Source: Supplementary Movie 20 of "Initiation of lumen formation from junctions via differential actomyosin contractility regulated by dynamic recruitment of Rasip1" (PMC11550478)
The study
The authors use live reporters, photoconversion, drugs and optogenetics in zebrafish embryos to ask how junctional proteins and apical membrane become separate compartments when endothelial cells form a new lumen, and what part actomyosin contractility and the protein Rasip1 play.

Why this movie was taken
It belongs to the experiments that manipulate contractility locally. A wild-type embryo expresses the junctional cadherin reporter Cdh5-Venus (probably green) and the light-inducible RhoA tool RhoA-BcLOV4-mCherry (Opto-RhoA, probably magenta) in its vessels; BcLOV4 moves to the plasma membrane in blue light. A hand-drawn region over the apical compartment is exposed continuously to a 450 nm laser during confocal imaging. The blue area seen in a later frame probably marks the illuminated region, but no legend confirms this. One panel; the first frame is labelled 'before activation', later ones carry a clock (last 06:46, probably min:s). No scale is given.

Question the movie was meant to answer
Does activating RhoA locally at the apical compartment alter the distribution of Cdh5 and of the Opto-RhoA tool, there or at the boundaries?

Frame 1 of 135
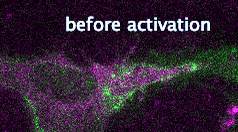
Endothelial cells are building a shared contact here, the place where a new lumen opens between them. Cdh5 (VE-cadherin) holds neighbouring cells together and couples through catenins to actin. As a lumen starts, Cdh5 has to clear from the middle of the contact and gather in a surrounding junctional ring, leaving an apical membrane patch inside. Actomyosin tension probably helps with that sorting. RhoA drives it through ROCK and myosin II, and in other work Rasip1 restrains RhoA through Arhgap29 (PMC8380458). The experiment will raise RhoA activity at the apical compartment alone and ask whether Cdh5 stays in place.

Before activation, the separation looks advanced but incomplete. Cdh5-Venus lines both edges of a tapering, elongated compartment, meets in a bright spot at its narrow tip, and forms patches at its broad end, while the interior holds little Cdh5 apart from a few clusters. This outline is probably the junctional ring around the apical patch. A thin Cdh5 line farther along the vessel marks another cell-cell junction. Opto-RhoA fills the cell body and the tapering compartment without a sharp membrane outline, as expected of a tool still mostly cytosolic in the dark. Beyond the tip it drops to a small fraction of that level although hazy Cdh5 continues, so the neighbour there probably carries little of the tool. The dim oval beside the contact is probably a nucleus that excludes it, though a lumen cannot be ruled out.

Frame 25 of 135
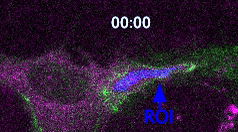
Local RhoA activation is only now starting: the clock reads 00:00, and the marked region, now labelled ROI, shows that the light is aimed at the apical patch and mostly stays inside the Cdh5 ring. In the light, BcLOV4 binds anionic lipids of the inner plasma membrane within seconds, as known from other work. There the attached RhoA can be loaded with GTP by resident GEFs and drive myosin II through ROCK.

The starting architecture is essentially kept. Cdh5 still borders both sides of the tapering compartment, with its bright tip and the patches at the broad end, so the junctions have not collapsed inward. Cdh5 and Opto-RhoA can both still be followed beneath the region marking: the apical interior holds only weak, scattered Cdh5.

Opto-RhoA is about a fifth lower in the patch than before activation, and higher in the cytoplasm on the far side of the nucleus. Cdh5 in the patch also falls by about a sixth, so a slightly different focus or detection setting explains this better than membrane recruitment, and no sharp membrane accumulation shows. This image, rather than the one before it, is the safer baseline for the response.

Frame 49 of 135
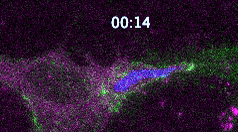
The junctional ring holds its shape through the first 14 seconds or so of local RhoA activation. Cdh5 still lines both sides of the compartment, keeps its bright spot at the tapered tip, and stays patchy at the broad end. A small Cdh5 cluster on the lower margin, near where the compartment narrows, looks slightly more distinct, but the difference is no larger than the noise. Neither the ring nor the tip has visibly drawn inward.

This delay is plausible. In cultured cells light-recruited tools reach the membrane within seconds, but RhoA must then be loaded with GTP, activate ROCK and build myosin II tension; in epithelial sheets, optogenetic RhoA raises traction over about a minute (PMC5309899).

Opto-RhoA still forms no sharp membrane line along the ring and is unchanged within the illuminated apical patch. It is about a tenth higher in the cell body beside the broad end and about a tenth lower in the cytoplasm beyond the nucleus, which may be the first hint of redistribution. The apical interior has gained no Cdh5. An unchanged ring this early does not yet mean Cdh5 is insensitive to RhoA.

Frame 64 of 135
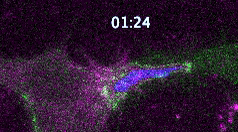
The first clear response is a gathering of Opto-RhoA in the cell body beside the broad end of the illuminated patch. It is evident by 00:28, is about 40% above its starting level by 00:56, and then levels off. Over the same minute the cytoplasm beyond the nucleus loses about a third of its Opto-RhoA, while Cdh5 haze there stays level. Bleaching or a general focus change would not give a loss in one place and a gain in another, so the tool is probably moving through the cell toward the lit side. Diffusing BcLOV4 would be captured at lit membrane, and stray light or slow dark release could spread it past the marked region. Still, no sharp membrane line forms, and the lit patch itself gains only about 15% at its broad part. The oval I read as a nucleus becomes less distinct because the cytoplasm around it empties of tool, while the oval keeps its level.

The Cdh5 ring stays continuous and its tip has edged back only slightly. At the broad end, the Cdh5 patches keep their brightness and position, and the apical interior gains no Cdh5. Over this minute, then, the tool redistributes before Cdh5 clearly does.

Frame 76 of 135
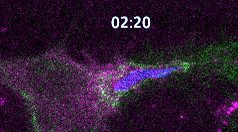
The junctional ring is drawing back at its tapered tip. The Cdh5 spot there creeps toward the cell body from early in activation and moves more plainly between 01:52 and 02:20, when it has retreated by roughly 8% of the ring's length. The Opto-RhoA-filled tongue of the cell withdraws with it, while the distant Cdh5 junction barely moves, which argues against whole-tissue drift. RhoA-driven myosin II pulling on actin attached to Cdh5 could shorten the ring this way, and the two-minute delay suits a build-up of tension. Tip remodelling without extra tension could also produce it.

At the broad end, the compact Cdh5 patch holds until 01:52 and then, from 02:06, becomes a looser, grainier band curving around the end of the apical compartment. Opto-RhoA stays concentrated in the adjoining cell body and is slightly denser at the upper shoulder, overlapping this Cdh5. Cdh5 is probably being rearranged along the ring: the broad end as a whole shows no clear net gain or loss, and the lit apical patch does not gain Cdh5 either.

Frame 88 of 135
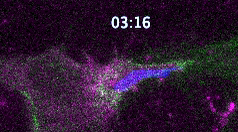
The tip of the junctional ring both loosens and keeps drawing back. Between 02:20 and 02:48 the compact Cdh5 spot spreads and dims, more than general fading of the reporter explains. By 03:16 Cdh5 forms a thinner band along the upper edge, with a faint extension past the lit patch, but its brightest part and the tip of the Opto-RhoA-filled tongue both lie nearer the cell body than at 02:20. A retreating cell end that leaves a thin strand of junction behind would look like this. Tension could be pulling the end in while spreading its Cdh5 clusters, though a small focus change could add to the loosening.

Opto-RhoA now stands about 50% above its starting level in the cell body against the broad end. It also lies between the patch and the upper Cdh5 line near the tip, and forms a small spot on the lower margin that persists from about 02:34. Capture at membrane bordering the lit area is probable, but a continuous membrane line is still missing.

At the broad end, Cdh5 remains a diffuse band. The lower limb of the ring can still be followed beneath the region marking, dimmer only toward the tip, and the apical patch shows no net Cdh5 gain.

The bright, reshaping structure outside the vessel is probably a separate cell carrying fluorescent material, such as a phagocyte.

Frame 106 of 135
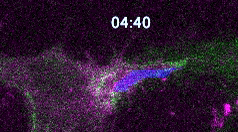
Opto-RhoA reaches its strongest enrichment beside the broad end under sustained local activation, about 60% above its starting level by 04:26, and Cdh5 appears to regroup there. The diffuse Cdh5 band begins to condense at about 04:12. By 04:26 to 04:40 it forms a clearer arc running roughly parallel to the lit patch, separated from it by a strip rich in Opto-RhoA and poor in Cdh5. Opto-RhoA overlaps the arc too, so recruited tool may be acting at the junction itself. Myosin II tension could cluster Cdh5 or fold junctional membrane there, although a focus change could also sharpen the arc. The broad-end Cdh5 as a whole has shifted slightly outward, away from the lit patch, rather than into it.

At the tapered tip, the thin strand seen past the patch is gone by 03:44 and Cdh5 sits as a short wedge by 04:40, a little nearer the cell body again. A slow retreat of the end fits better than repeated swings. Opto-RhoA keeps one spot on the lower margin near the tip. The apical interior still shows no net Cdh5 gain.

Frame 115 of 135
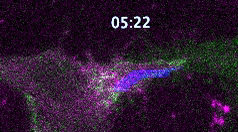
The illuminated cell begins to change shape along its lower margin. From 04:40 to 05:22 Opto-RhoA-filled cytoplasm bulges outward below the middle of the lit patch, leaving a sharper notch beneath the broad end. Contraction squeezing cytoplasm sideways could do this, as could a protrusion of the cell or a shift in the plane of focus.

Cdh5 at the broad end keeps rearranging. The arc of 04:40 loosens by 04:54. By 05:08 to 05:22, Cdh5 has regrouped into a short, irregular bar and scattered clusters, with Opto-RhoA overlapping them. RhoA-driven myosin II may be clustering Cdh5 or buckling the junctional membrane, but the distant Cdh5 junction also looks more diffuse at 05:22, so focus may contribute.

Opto-RhoA stays concentrated in the adjoining cell body, and the broad part of the lit patch itself now holds about a third more than at the start, consistent with continued capture near the illuminated membrane. Its spot on the lower margin near the tip fades after 04:54, so that was not a stable recruitment site. The Cdh5 at the tapered tip holds its place within noise. The lit apical patch has gained no Cdh5.

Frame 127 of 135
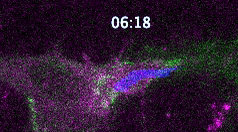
The lower margin of the illuminated cell stays bulged, and from about 05:36 a faint, thin process carrying Opto-RhoA appears below it, clear by 06:18. It could be a filopodium or a strand left behind as the margin moves; this movie cannot tell them apart. The lower Cdh5 limb lies farther out beside the bulge, so the compartment is now wider in its middle.

At the broad end, the Cdh5 bar of 05:22 breaks up by 05:50 into a rounded, grainy patch that stays beside the lit area until 06:18. The distant Cdh5 junction is no blurrier over this period, so general focus loss is an unlikely cause. Fluctuating myosin II tension or folding of junctional membrane could loosen it, but swings of this size also occurred in the first two minutes.

Opto-RhoA overlaps this patch a little less than before. Within the broad part of the lit area it stays near its highest level, almost 40% above the start at 05:36, and eases by 06:18. That continues a gradual rise since the first minute rather than a brief pulse. It still forms no sharp membrane line.

At the tapered tip, the Cdh5 wedge steps back again by 06:04 to 06:18. The ring has shortened from this end without closing, and no Cdh5 has built up in the apical patch.

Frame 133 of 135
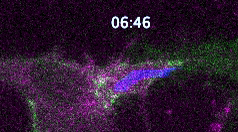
The Cdh5 at the broad end of the junctional ring regroups once more. The rounded, grainy patch of 06:18 tightens at its upper side into a compact focus by 06:32, with Opto-RhoA overlapping it. By 06:46 this focus heads a broken chain of Cdh5 clusters running to the lower margin, still just outside the lit patch. RhoA-driven myosin II gathering cadherin into clusters, or buckling the junctional membrane, would fit. Ordinary junction turnover could do the same: in another movie of this study, an untreated wild-type ring also reshuffles Cdh5 clusters at its end over minutes.

At the tapered tip, the Cdh5 wedge thins by 06:32 and reaches about as far at 06:46. Its brightest part has ended some 20 to 25% of the ring's length closer to the cell body than at 00:00, and its leading edge about 15%. The bulge on the lower margin and the thin Opto-RhoA process below it persist.

Opto-RhoA remains enriched in the adjoining cell body and the broad part of the patch, without a sharp membrane line. After nearly seven minutes the ring has shortened from its tip but neither closed nor dispersed, and the apical interior beneath the region marking holds no more Cdh5 than at the start.

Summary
Endothelial cells enclose an apical patch with a junctional ring of Cdh5, which couples to actin through catenins. In other work, light brings BcLOV4 to the membrane, where its RhoA drives myosin II through ROCK. Before activation, Cdh5 outlined a tapered compartment and Opto-RhoA filled the cell diffusely. Through 00:14 the ring barely changed. From 00:28 Opto-RhoA gathered in the cell body beside the broad end, 40% above its 00:00 level by 00:56 and 60% by 04:26, while cytoplasm beyond the nucleus lost about a third. No sharp membrane line formed. Cdh5 followed: from 02:06 the compact broad-end patch became a grainy band, and the tip loosened. The tip also withdrew slowly, its leading edge by about 15% of the ring's length by 06:46, while the distant junction barely moved. From about 04:40 the lower margin bulged, and a thin process later appeared below it. The ring neither closed nor collapsed. Myosin II tension could explain these changes, but tension was not measured.

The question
The movie answers much of it, for one cell. At the boundaries, Cdh5 becomes less compact and the tip retreats (compare 00:00 with 03:16 and 06:46). In an untreated wild-type ring from the same study, the tip edge retreated by no more than about 6% of ring length over any seven minutes, although its end clusters also reshuffled. Inside the apical compartment, both signals can be read beneath the region marking: Cdh5 shows no net gain and fades about as much as the neighbouring haze, while Opto-RhoA rises by almost 40% in the broad part of the patch by 05:36. The paired gain and loss of Opto-RhoA within the cell points to redistribution rather than bleaching. However, the image before activation already showed some enrichment on the patch side, so the rise over the dark state is smaller than the rise over 00:00. Without a light-only control, a RhoA effect cannot be fully separated from ordinary remodelling or focus changes.

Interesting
First, the stretch beyond the tapered tip shows hazy Cdh5 but only a small fraction of the Opto-RhoA. The neighbouring cell probably lacks the tool, so tension may be raised on one side of the junction, and the tip would retreat toward the expressing cell, as seen. Confidence is moderate. Mosaic embryos with a separate cell label, imaged in depth, would test it.

Second, the lower margin bulges outward late, below the lit patch, and carries a thin Opto-RhoA process. Contraction may squeeze cytoplasm sideways, or the cell may be protruding. Confidence is moderate for the change and low for the cause, since focus could contribute. Volumetric imaging with an actin reporter would help.

Third, broad-end Cdh5 clusters and loosens over tens of seconds. This could reflect pulsed myosin II activity or folding membrane, but similar swings occurred in the first two minutes, so they may be noise or normal turnover. Confidence is low. A myosin reporter imaged with Cdh5, with and without ROCK inhibition and light, would separate these.

